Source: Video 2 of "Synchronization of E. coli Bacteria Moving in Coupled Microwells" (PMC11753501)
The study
The authors make arrays of tiny cavities in PDMS (a transparent silicone), let swimming Escherichia coli settle into them from a bulk culture, and film how individual cells move in confinement, in single cavities and in neighbouring cavities with or without a connecting channel.

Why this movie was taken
It is part of the basic description of one cell in one isolated cavity. The strain is a delta CheA mutant (called "smooth sailing" by the authors), in LB medium at 30 °C. The cavity is circular, 8 µm in diameter and 2.5 µm deep. There is no fluorescent marker: the image is greyscale transmitted light through a 100× oil objective on an inverted microscope (described as phase contrast in the main text, bright-field in the methods). Single panel, one cavity in view. Recordings were typically taken at one frame per 0.23 s for about 2 min; the exact timing of this file is not stated and no clock is printed. Scale bar 2 µm.

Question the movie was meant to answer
How does a single bacterium move over time inside a circular microcavity?

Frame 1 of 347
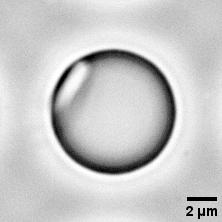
The system is a single E. coli cell held in a cavity only a few body lengths across. In another movie of the study, cavities in such an array gain and lose cells, so the cavity probably opens to the culture on one face. E. coli swims by spinning several helical flagella, each turned by a rotary motor powered by proton flow across the inner membrane. With the motors turning counterclockwise, the filaments bundle and push the body forward. In wild-type cells, the kinase CheA phosphorylates CheY, which switches motors to clockwise, and the cell tumbles. Without CheA this signal is lost, so the mutant should run almost without tumbling. Any turning should therefore come mostly from the walls, from hydrodynamic coupling to the end wall of a cavity only 2.5 µm deep, or from rotational diffusion. The movie asks what path such a runner takes when it cannot swim straight for more than 8 µm.

The cell now lies against the side wall: a rod about 3.8 µm long and 1 µm wide, its rim-side end slightly faded, with its long axis nearly tangential and both poles close to the curved edge. This is the posture expected of a pusher that has met a wall and been turned along it, though one frame cannot show whether it is swimming, or which pole leads, since the flagella are unresolved. It shows no obvious division constriction.

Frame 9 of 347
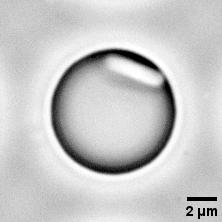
The cell is swimming, guided along the side wall. It travels about a quarter of the circumference clockwise in the image, always the same way, without leaving the wall or reversing. This identifies the front: the rod starts almost tangential, then from about frame 4 the leading pole sits 7–9° into the wall with the rear slightly further inward. That tilt suggests a flagellar bundle pushing from behind, with the nose pressed into the curve and the wall continually turning the stiff rod. Such sustained, directed travel is hard to attribute to diffusion, and the absence of tumbles so far fits the loss of CheA.

The centre advances nearly 5 µm along the wall, or about 2.6 µm/s if frames are 0.23 s apart. E. coli typically swims at 10–30 µm/s in open liquid. In other work, one flat wall cut speed by only about 20%, and gaps of 2–3 µm between two plates changed it little (PMC7214458), so plain drag from a nearby surface is unlikely to explain the whole difference. Thrust spent pushing into the curved wall, a cramped bundle, low motor output or different timing are possible.

The rod looks shortest at frame 2, about 3.5 µm, and is near 4.2 µm again by frame 4, far too soon for growth, so it was probably tilted in depth at first.

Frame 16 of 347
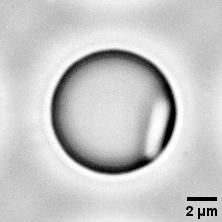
The cell continues to orbit along the wall in the same clockwise direction, adding nearly another quarter turn. Its body axis rotates by about 80°, matching its progress around the cavity, so the wall redirects the rod about as fast as it advances. The leading pole remains slightly closer to the wall, supporting steady propulsion from behind. No reversal or abrupt reorientation appears, as expected without CheA.

The average pace is near 2.9 µm/s if frames are 0.23 s apart. The cell mostly advances 9–11° per frame but takes three steps of 14–16° between frames 10 and 13. Around frame 11 its rear fades slightly, so it may pitch in depth; altered drag could explain the faster steps, though uneven frame timing could too.

Near a single surface, flagellar rotation bends E. coli paths to one side, clockwise when seen from the liquid (PMC13078776). That handedness, or the angle of first wall contact, could have set the direction. The orbiting cells I could follow in the study's rectangular, paired and connected cavities also circle clockwise, which favours a handed cause, although which surface matters cannot be told here.

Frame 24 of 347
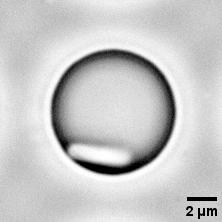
The cell keeps orbiting the wall clockwise at a nearly constant pace, adding almost another quarter turn (about 87°) without pausing, reversing or leaving the wall. Its steps stay near 8-13° per frame, about 2.5 µm/s if frames are 0.23 s apart. The bundle must therefore be delivering steady thrust, as expected if the motors stay counterclockwise without CheA.

The body axis turns by the same amount, and the leading pole stays tilted roughly 10° into the wall. That constant tilt suggests a mechanical balance: thrust presses the nose outward while the wall pushes it back inward, turning the cell just fast enough to follow the curve. Being stiff and straight, the rod spans the arc like a chord, leaving a gap beside its middle.

The full length, about 4 µm, stays sharp, so the cell is lying flat. No faster step occurs here, which fits the proposed link between pitching and the earlier burst but does not rule out uneven frame timing.

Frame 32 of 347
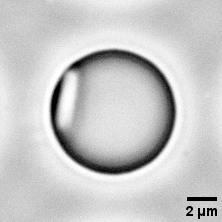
The cell keeps orbiting clockwise against the side wall, adding about 86°, so since frame 1 it has come roughly once around, in about 7 s if frames are 0.23 s apart. Across that circuit it has not reversed, stopped or swum off across the middle, as expected if its motors stay counterclockwise without CheA.

The wall is probably holding the heading too. Rotational diffusion typically turns a free *E. coli* by tens of degrees within several seconds, yet the leading pole has only eased from about 9° into the wall to 3–5°, without turning away from it. Any small inward turn is probably undone because a straight-swimming cell soon meets the curved wall again.

Speed averages about 2.6 µm/s, but steps vary from about 4° to 15° per frame while the rod stays near 4.2 µm long. The rear pole blurs slightly at frame 28, before one of the larger steps, so minor pitching is possible, but uneven pace does not clearly require it.

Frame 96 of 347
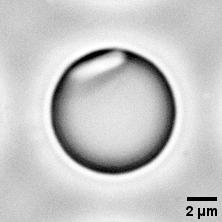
The cell is still orbiting the wall clockwise with the same pole leading, and it has just recovered from a strong disturbance. After a fast stretch (about 14° per frame over frames 33–43), its rear swings inward until at frames 44–45 the nose points about 25° into the wall. The cell slows to about 7° per frame and is back below 10° by frame 47. The wall probably supplies the correction: with the nose held at the curve, continued thrust would bring the rear back alongside.

Since frame 32 it has made just over two more circuits, roughly 15 s if frames are 0.23 s apart. Wild-type *E. coli* usually tumbles about once per second, so this persistence fits motors lacking the CheA signal, with the wall restoring the heading.

The pace averages about 12° per frame, or 2.9 µm/s, with no lasting loss of thrust. At frames 53–54 the cell advances only about 3° per frame after one 19° step, a brief hesitation or uneven frame timing. The proton-motive force driving the motors is probably holding up; gas-permeable PDMS may help by supplying oxygen. Apart from the swing, the nose leans from near zero to about 13°, so thrust and wall contact balance only on average. The rod remains about 4.2 µm long, without visible constriction.

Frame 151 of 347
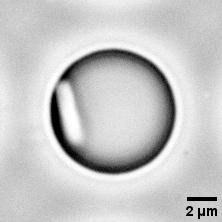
The cell is still circling clockwise with the same pole leading, so its thrust and heading have not lastingly changed. It makes slightly more than one lap between frames 120 and 151, a period near 31 frames (about 7 s at 0.23 s each, roughly 2.8 µm/s). A flagellar bundle kept together by counterclockwise motors, with the wall correcting the course, remains the likeliest explanation.

The pace is uneven rather than constant, from about 1° at frame 101 to 21° at frame 105, but never backward. Near frames 131–135 the rod shortens to about 3.9 µm and its rear fades, probably because it pitches or shifts in depth, yet its average pace does not change, so pitching need not speed it up. Around frame 149 the rear swings inward until the nose points about 19° into the wall, easing to 13° by frame 151.

At frames 130–134 another blurred, cell-sized rod sweeps past beside the cavity and over its edge, at about 4.5 µm per frame against 0.65 for the resident. It is probably a free swimmer in the culture at another depth, so the resident looks about seven times slower whatever the frame timing. No division constriction is visible.

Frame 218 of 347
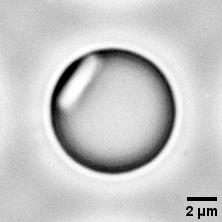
The cell is still orbiting clockwise against the side wall with the same pole leading, now about 50 s and seven laps in. From frame 187 to 218 it covers just under one lap, about 11° per frame (2.7 µm/s at 0.23 s each), and it circles without interruption from frame 151.

Its posture is tested in both directions. At frames 168–173 the rod lies close along the wall with its nose turned up to 6° inward, and at frame 169 it looks only about 3.3 µm long while its rear fades into the rim, probably because it pitches. Some fading recurs near frame 195. At frames 203–209 the reverse happens: the rear swings inward and the nose points 11–19° into the wall, and the cell slows to about 8° per frame over frames 205–210 before the tilt drops to 3°. Neither posture frees it, so wall guidance tolerates moderate changes in heading.

Thrust has not declined lastingly. A closed cavity of this size would hold only some ten million oxygen molecules, which an actively respiring *E. coli* could probably use up within tens of seconds. Supply through the PDMS, or from the culture if one face is open, could therefore be sustaining the proton-motive force, although fermentation could also contribute. The rod returns to about 4.2 µm, without visible constriction.

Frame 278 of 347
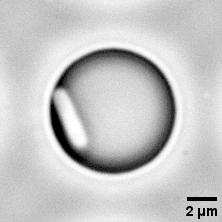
The cell keeps up its wall-guided orbit, clockwise with the same pole leading, about nine laps and 64 s in (at 0.23 s per frame). It circles without interruption from frame 218, and from frame 247 to 278 covers most of a lap at roughly 10° per frame, or 2.5 µm/s, slightly slower than before. This is within its usual variation, so it is no evidence of failing thrust, and the absence of reversals still fits motors that stay counterclockwise without CheA.

The tilt keeps wandering and being corrected. At frames 241–242 the nose turns about 4° inward; near frames 250–251 the rear swings inward until the nose points about 16° into the wall, and by frame 256 the tilt is back near 5°. At frame 278 it is again about 15°. The orbit thus recovers from moderate disturbances within about a second.

The unseen bundle may contribute: *E. coli* filaments are typically 5–10 µm long, so it probably bends or touches the wall behind the cell, influencing the tilt and adding drag. The rod remains just over 4 µm long, without visible constriction.

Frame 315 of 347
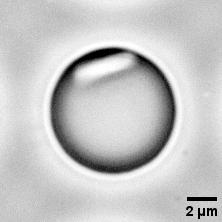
The cell keeps its clockwise orbit, now about ten laps and 72 s in at 0.23 s per frame, with the same pole leading. It covers about one and a quarter laps at roughly 12° per frame, or 3.0 µm/s, so propulsion has not faded and the motors still show no sign of switching, as expected without CheA.

The wall's grip was briefly tested. At frames 301–304 the nose turns about 3–4° inward while the rear fades into the wall edge, probably because the cell pitches. By frame 306 the rod is nearly tangential, and by now the nose again leans about 8° outward. Nose contact may usually guide the cell, but the orbit survives its brief loss. A straight swimmer heading slightly inward soon meets the curve again, and hydrodynamic attraction may help.

At frames 286–291 another blurred, cell-sized rod passes outside the cavity, curving around it over the PDMS at about 3 µm per frame in its clearest steps, several times faster than the resident. It is probably a free swimmer at a different depth, in liquid that lies across the array.

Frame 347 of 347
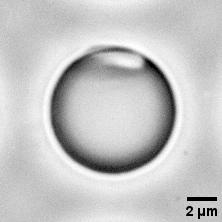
The cell ends the movie in the same wall-guided orbit, clockwise with the same pole leading. It completes slightly more than one further lap at about 12° per frame on average, making about eleven laps in 80 s at 0.23 s per frame. No reversal or lasting loss of speed appears, as expected for motors without the CheA signal and a sustained proton-motive force.

The nose leans as much as 14° into the wall near frame 318 and 11° at frame 339, but at frames 325–328 and 345 it turns slightly inward, by up to 6°, without a change of pace. In those inward stretches the rod looks short, about 3.6 µm, and its rear fades across the wall edge, as it does again at frame 347, probably because the cell pitches. Guidance therefore does not require a constant nose-in tilt; repeated contact, perhaps helped by hydrodynamic attraction, seems enough.

At frames 329–333 another blurred, cell-sized rod crosses the view, passing over the PDMS, straight across the cavity and out over the opposite edge at about 4 µm per frame, some six times the resident's pace. The side walls do not deflect it, so it is probably swimming at a different depth rather than entering, and the resident keeps its course.

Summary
A single ΔcheA *E. coli* turned confined swimming into a stable orbit. Its flagellar motors, unseen here but known to stay counterclockwise without CheA signalling, probably maintain a bundle that pushes from behind, while the side wall keeps turning the stiff, roughly 4.2 µm rod. From the first frame to the last it circled clockwise with the same pole leading, completing about 11 laps.

The cell advanced clockwise in every frame interval, taking 28–34 frames per lap, about 31 on average. At 0.23 s per frame, that is about 7 s per lap, 2.8 µm/s and 80 s in total. Its pace shows no downward trend, so the proton-motive force probably held up.

The nose usually leaned about 6° into the wall, but the tilt ranged from about 6° inward to 25° outward (frames 44–45), and the rod sometimes appeared to pitch, most clearly at frame 169. The orbit recovered each time. I saw no reversal, tumble or division constriction. Other swimmers passed the cavity at frames 130–134, 286–291 and 329–333 without visibly disturbing it.

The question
The cell moves along the circular wall in one direction, its long axis nearly tangential and its centre about 3.2 µm from the cavity centre, without exploring the middle. The movie answers this clearly for this cell. Frames 1–32 show the first lap and its posture, frames 96, 278 and 347 show the same orbit later, and the unbroken clockwise advance rules out a lasting interruption.

It only partly explains why. Steady thrust and wall contact fit the motion, but flagella are unresolved, and without a wild-type cell the missing tumbles cannot be assigned to CheA loss. Smooth-swimming ΔcheY cells can still reverse when jammed, without motor switching (PMC7326100), so the lack of reversals also suggests that this wall never stalls the cell for long. Speeds depend on frame timing: a two-minute recording would give about 1.9 µm/s.

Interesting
1. Disturbances of tilt fade within about 3–4 frames, or just under a second at 0.23 s per frame. The largest swing, 25° at frame 44, slowed the cell and was gone by frame 47, but over the whole movie tilt and pace are not reliably linked. The wall probably acts as a restoring spring on heading. Faster imaging in many cells, with cavities of different diameter, would test this.

2. The cell moves about 0.65 µm per frame, while the blurred swimmers passing outside cover roughly 3–4.5 µm, so it is several times slower whatever the timing, assuming they are comparable cells. Other work found only modest slowing beside one wall or in gaps of 2–3 µm (PMC7214458), so surface drag alone is an unlikely cause. Thrust wasted against the curve, a bundle bent in the small cavity or a weak swimmer remain possible. Compare the same cell before and after it enters, with labelled flagella.

3. Direction never switches, and the orbiting cells I followed in a rectangular cavity, a separate pair and a connected pair from the same study also go clockwise. A shared handedness is therefore likelier than chance first contact. *E. coli* curves to one side near a surface (PMC13078776), which could bias the wall it presses against, but the viewing side is unknown and the sample small. Count directions across many cavities with known orientation and depth, and include wild-type cells to see whether tumbles reset direction.

